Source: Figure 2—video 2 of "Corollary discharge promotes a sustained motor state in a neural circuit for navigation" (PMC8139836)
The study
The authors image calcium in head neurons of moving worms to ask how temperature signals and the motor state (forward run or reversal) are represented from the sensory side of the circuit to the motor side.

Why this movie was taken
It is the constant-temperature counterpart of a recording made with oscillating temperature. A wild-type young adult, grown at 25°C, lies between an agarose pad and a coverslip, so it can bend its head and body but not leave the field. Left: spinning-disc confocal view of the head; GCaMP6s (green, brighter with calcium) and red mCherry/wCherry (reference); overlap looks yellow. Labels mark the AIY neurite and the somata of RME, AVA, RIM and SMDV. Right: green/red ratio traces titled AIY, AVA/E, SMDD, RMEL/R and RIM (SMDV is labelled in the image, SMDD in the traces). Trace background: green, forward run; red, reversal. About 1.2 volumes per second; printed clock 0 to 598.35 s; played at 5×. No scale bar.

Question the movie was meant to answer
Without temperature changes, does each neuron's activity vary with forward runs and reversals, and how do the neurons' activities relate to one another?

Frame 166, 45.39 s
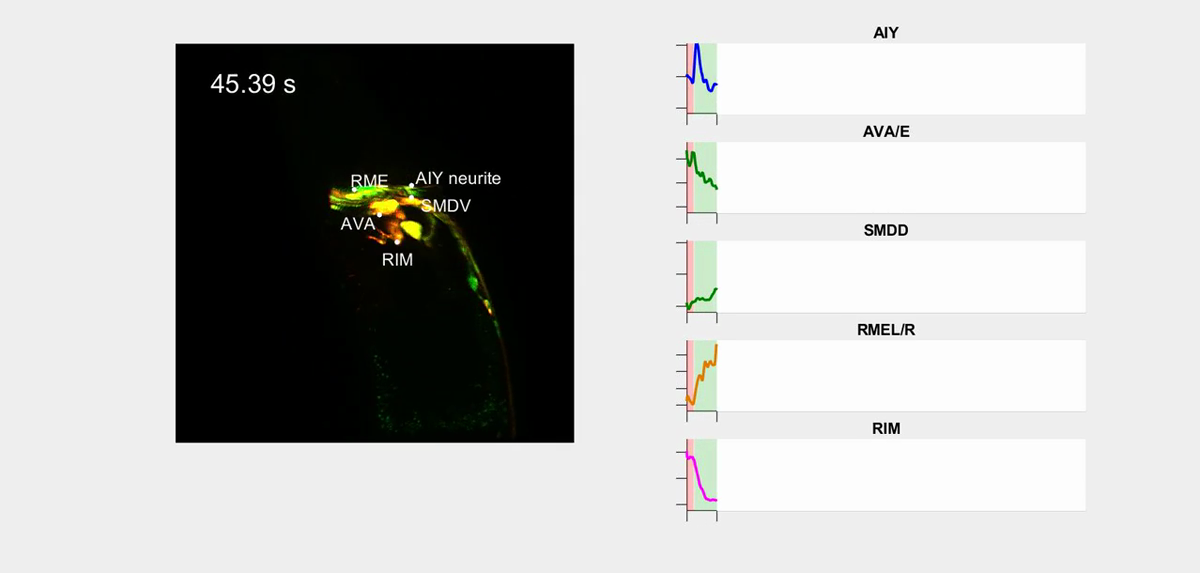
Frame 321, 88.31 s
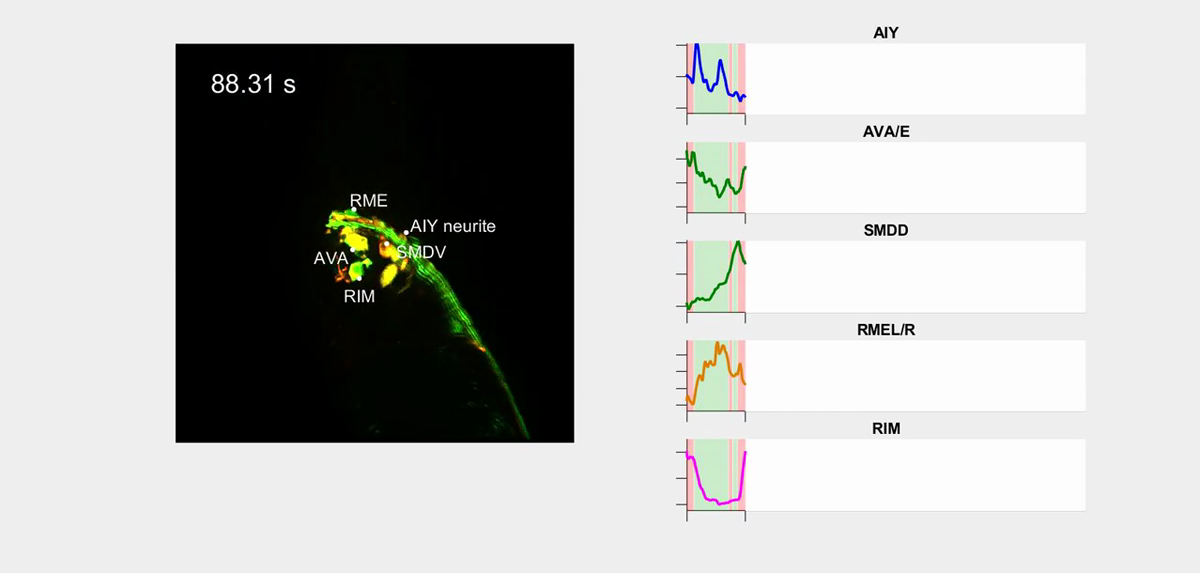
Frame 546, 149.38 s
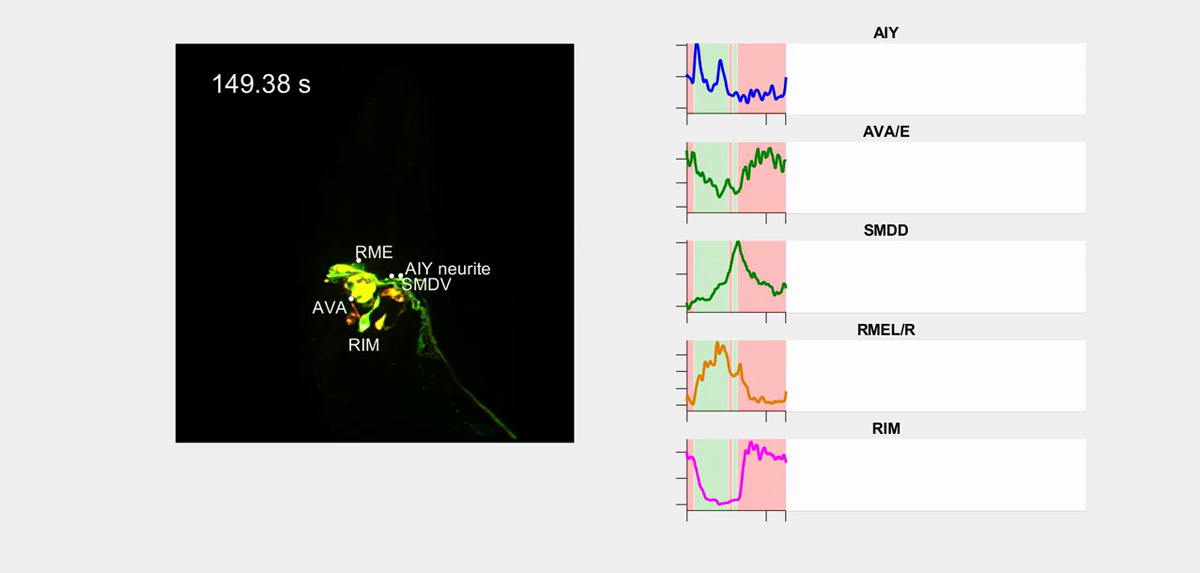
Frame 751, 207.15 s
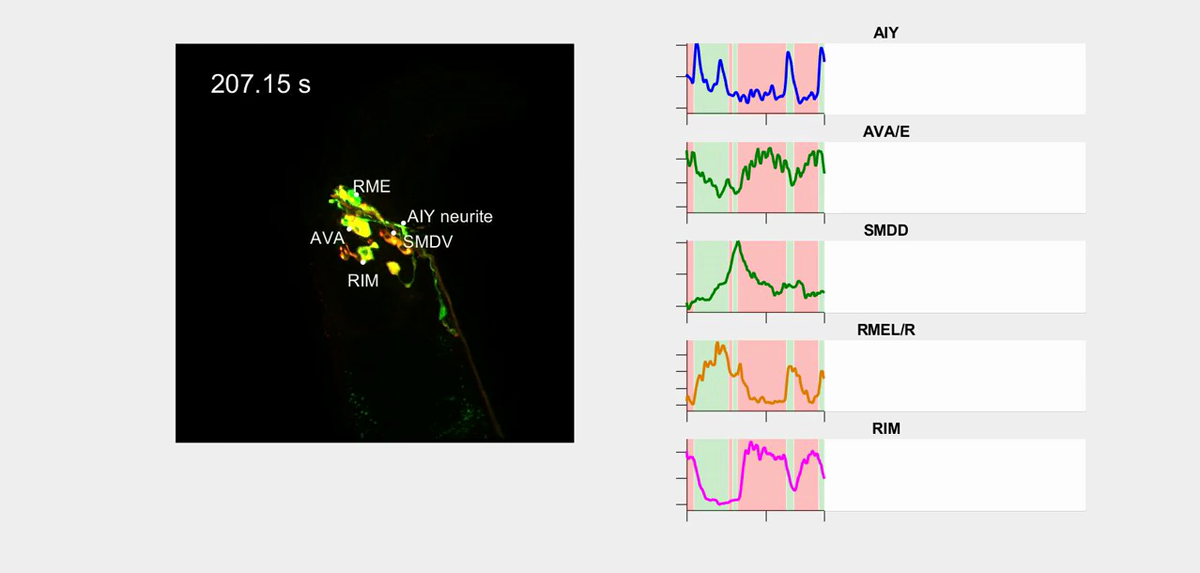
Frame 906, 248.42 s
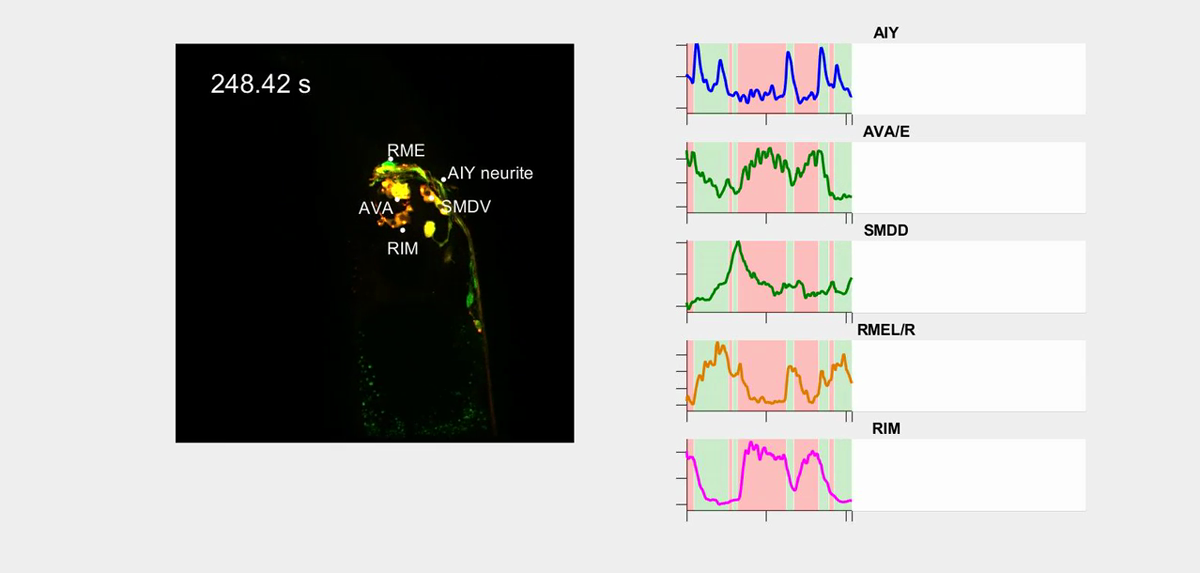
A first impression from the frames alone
AIY surges may depend on the direction of the head bend: large with ventral exits from reversal, smaller with dorsal exits. Seen: near the large AIY peaks at about 15, 153 and 203 s the nerve ring has nearly the same tilt, with the head bent toward the ventral cord. A within-run AIY peak near 50 s also appears as the head goes from a less ventral posture at 45 s to this tilt. Run onsets near 390 and 486 s instead share a dorsal bend with an SMDD jump, and their AIY peaks are smaller. Inference: AIY may carry, or receive, a combination of forward state and bend direction, giving two stereotyped ways out of reversal. This could explain why AIY marks some onsets strongly and also peaks within runs. Against a simple rule: ventral postures at 340-343 and 563 s lack high AIY, and the dorsal exits come late, when AIY peaks are generally lower. The onset at 441 s is a useful test: it is late and ventral, with only a moderate peak.

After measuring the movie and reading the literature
AIY surges mark run starts, not bend direction
In this one worm the AIY neuron surged at 10 of 12 switches from backing up to crawling forward, and which way the head was bent at the switch did not explain the size of the surge once recording time and one three-second run were set aside.

What cannot be tested comes first. Whether tilt contaminates the AIY region needs a calcium-insensitive fluorophore, and whether any posture rule is general needs many worms; neither is in these movies. What follows is correlation in one animal with 12 run onsets.

AIY sits just downstream of the temperature sensor, and the paper's main claim is that it receives a copy of the forward-crawling command. The first reader saw that the largest AIY surges share one head posture and that two smaller ones come with a dorsal bend, and proposed that AIY combines forward state with bend direction.

The postures are real: 21-23 degrees at 12, 151 and 201 s, dorsal at 393 and 490 s. But 22 degrees is near-central for this worm, not a ventral exit.

The strongest evidence against a bend rule comes from reversals. The head swings ventrally 21 times; AIY surges follow only four, and those four are exactly the swings within 8 s of a run start; none of the other 17 is followed by a surge. Forward state plus time explains 53% of AIY variance and bend adds half a percent (p=0.51), although the same posture measure finds SMDD's dorsal bias (r=-0.61).

Some results favour the reader. Peak height ranks with bend at onset (rho 0.75, p=0.005), and a third dorsal onset, 72.5 s, barely rises. But the relation rests on that 3-s run: without it the time-corrected value falls to 0.40 (p=0.25), and for the rise to 0.01. In video 1, under oscillating temperature, 8 of 9 onsets fit a rule of large with SMDV and small without, though head tilt does not predict AIY. The paper's averages allow this only under oscillating temperature (Fig. 2I), and Fig. 2H shows three large surges with SMDD instead.

State is not the whole story either: 10 of 12 onsets rise clearly, yet 5 of 16 AIY rises are not at onsets, including the large one at 48 s, which remains unexplained.

I read the pattern as the paper's run-start signal, declining with time, with posture mostly incidental (inference, about 70%). Fig. 3-supp 1B already plots what appears to be this trace. A study of directed turning reports turn-direction signals in SMDV, RIV and SAAV; no passage returned concerns AIY.

Caution on labels: SMDD and SMDV are exchanged between image and traces in video 1 and between it and Fig. 2E; this movie does not match Fig. 2H, which its caption cites.

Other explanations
1. AIY carries motor state x bend direction (the reader's). For: peak vs bend at onset rho 0.75, p=0.005, n=12; in video 1 AIY vs SMDV r=0.56 (forward 0.61), not SMDD (-0.12, forward -0.43); 3 of 4 large onsets (61, 336, 460 s) have SMDV, 5 of 5 small ones do not; exception 433 s, large with SMDD. SMDV rise vs peak rho 0.67, p=0.05, n=9. Against: video 1 head tilt does not predict AIY (r=-0.11; onset tilt rho -0.38), warming overlaps there; main movie tests above; Fig. 2H opposite; Fig. 2I AIY-SMDV about 0 at constant temperature; RIM-ablated AIY-SMDV -0.09, -SMDD 0.30 (SMD label identity unverified there). About 15%.

2. Elapsed time alone sets height. For: peak rho -0.62, p=0.03. Against: rise rho -0.26, p=0.42. About 8% alone; a likely contributor.

3. ROI contamination or tilt artefact. For: activity is the mean of the top 30 pixels of an ROI in the crowded ring; the AIY trace could not be located at its dot in the rendered projection (best r 0.52 elsewhere; at the dot 0.21 with AIY, 0.68 with RIM). Against: AIY vs tilt r=-0.15, p=0.2; 17 ventral swings without a surge. Untestable fully. About 7%.

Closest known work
Opened: PMC8139836 (source). Same: AIY surges at run onset, AIY-SMD correlations plotted. Differs: no posture or exit-direction test.
Opened (passages on AIY, SMDV, dorsal and ventral turns): PMC13246447, Neural sequences underlying directed turning. Same question for other neurons: SMDV, RMDV, RIV are higher in ventral than dorsal turns after reversals, SAAV differs before the turn. No passage returned mentions AIY. What would be left as new is only the AIY part, which the present data do not support.
Search openings only, not opened: PMC11326294 (preprint of the above), PMC6325537 (RIA encodes head orientation and stimuli), PMC8570696 (RIM stabilises forward and reversal states), PMC6010301 (SMDD stretch response), PMC8439659 (population decoding of velocity and curvature). Searches: checks.

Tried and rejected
RME-to-AIY tilt was dropped as main measure (RME dot confused with text); AVA-SMD tilt correlates 0.89 with it. In video 1 AVA-SMD tilt does not separate SMDV and SMDD (-0.13, -0.21) but RME-AIY tilt does (0.53, -0.65), so the latter was used. Positive controls: forward-run SMDD vs bend r=-0.61; RIM pixel ratio vs RIM trace r=0.92. Failed: locating AIY in pixels; the SMD dot's ratio did not match SMDD directly (r=0.05), only a site beside it. Late cord angles are partly interpolated. Three onsets (72.5, 201, 316 s) fall next to uncoloured pixel strips, so their times carry a few seconds of uncertainty. Trace-clock sync within about 4 s.

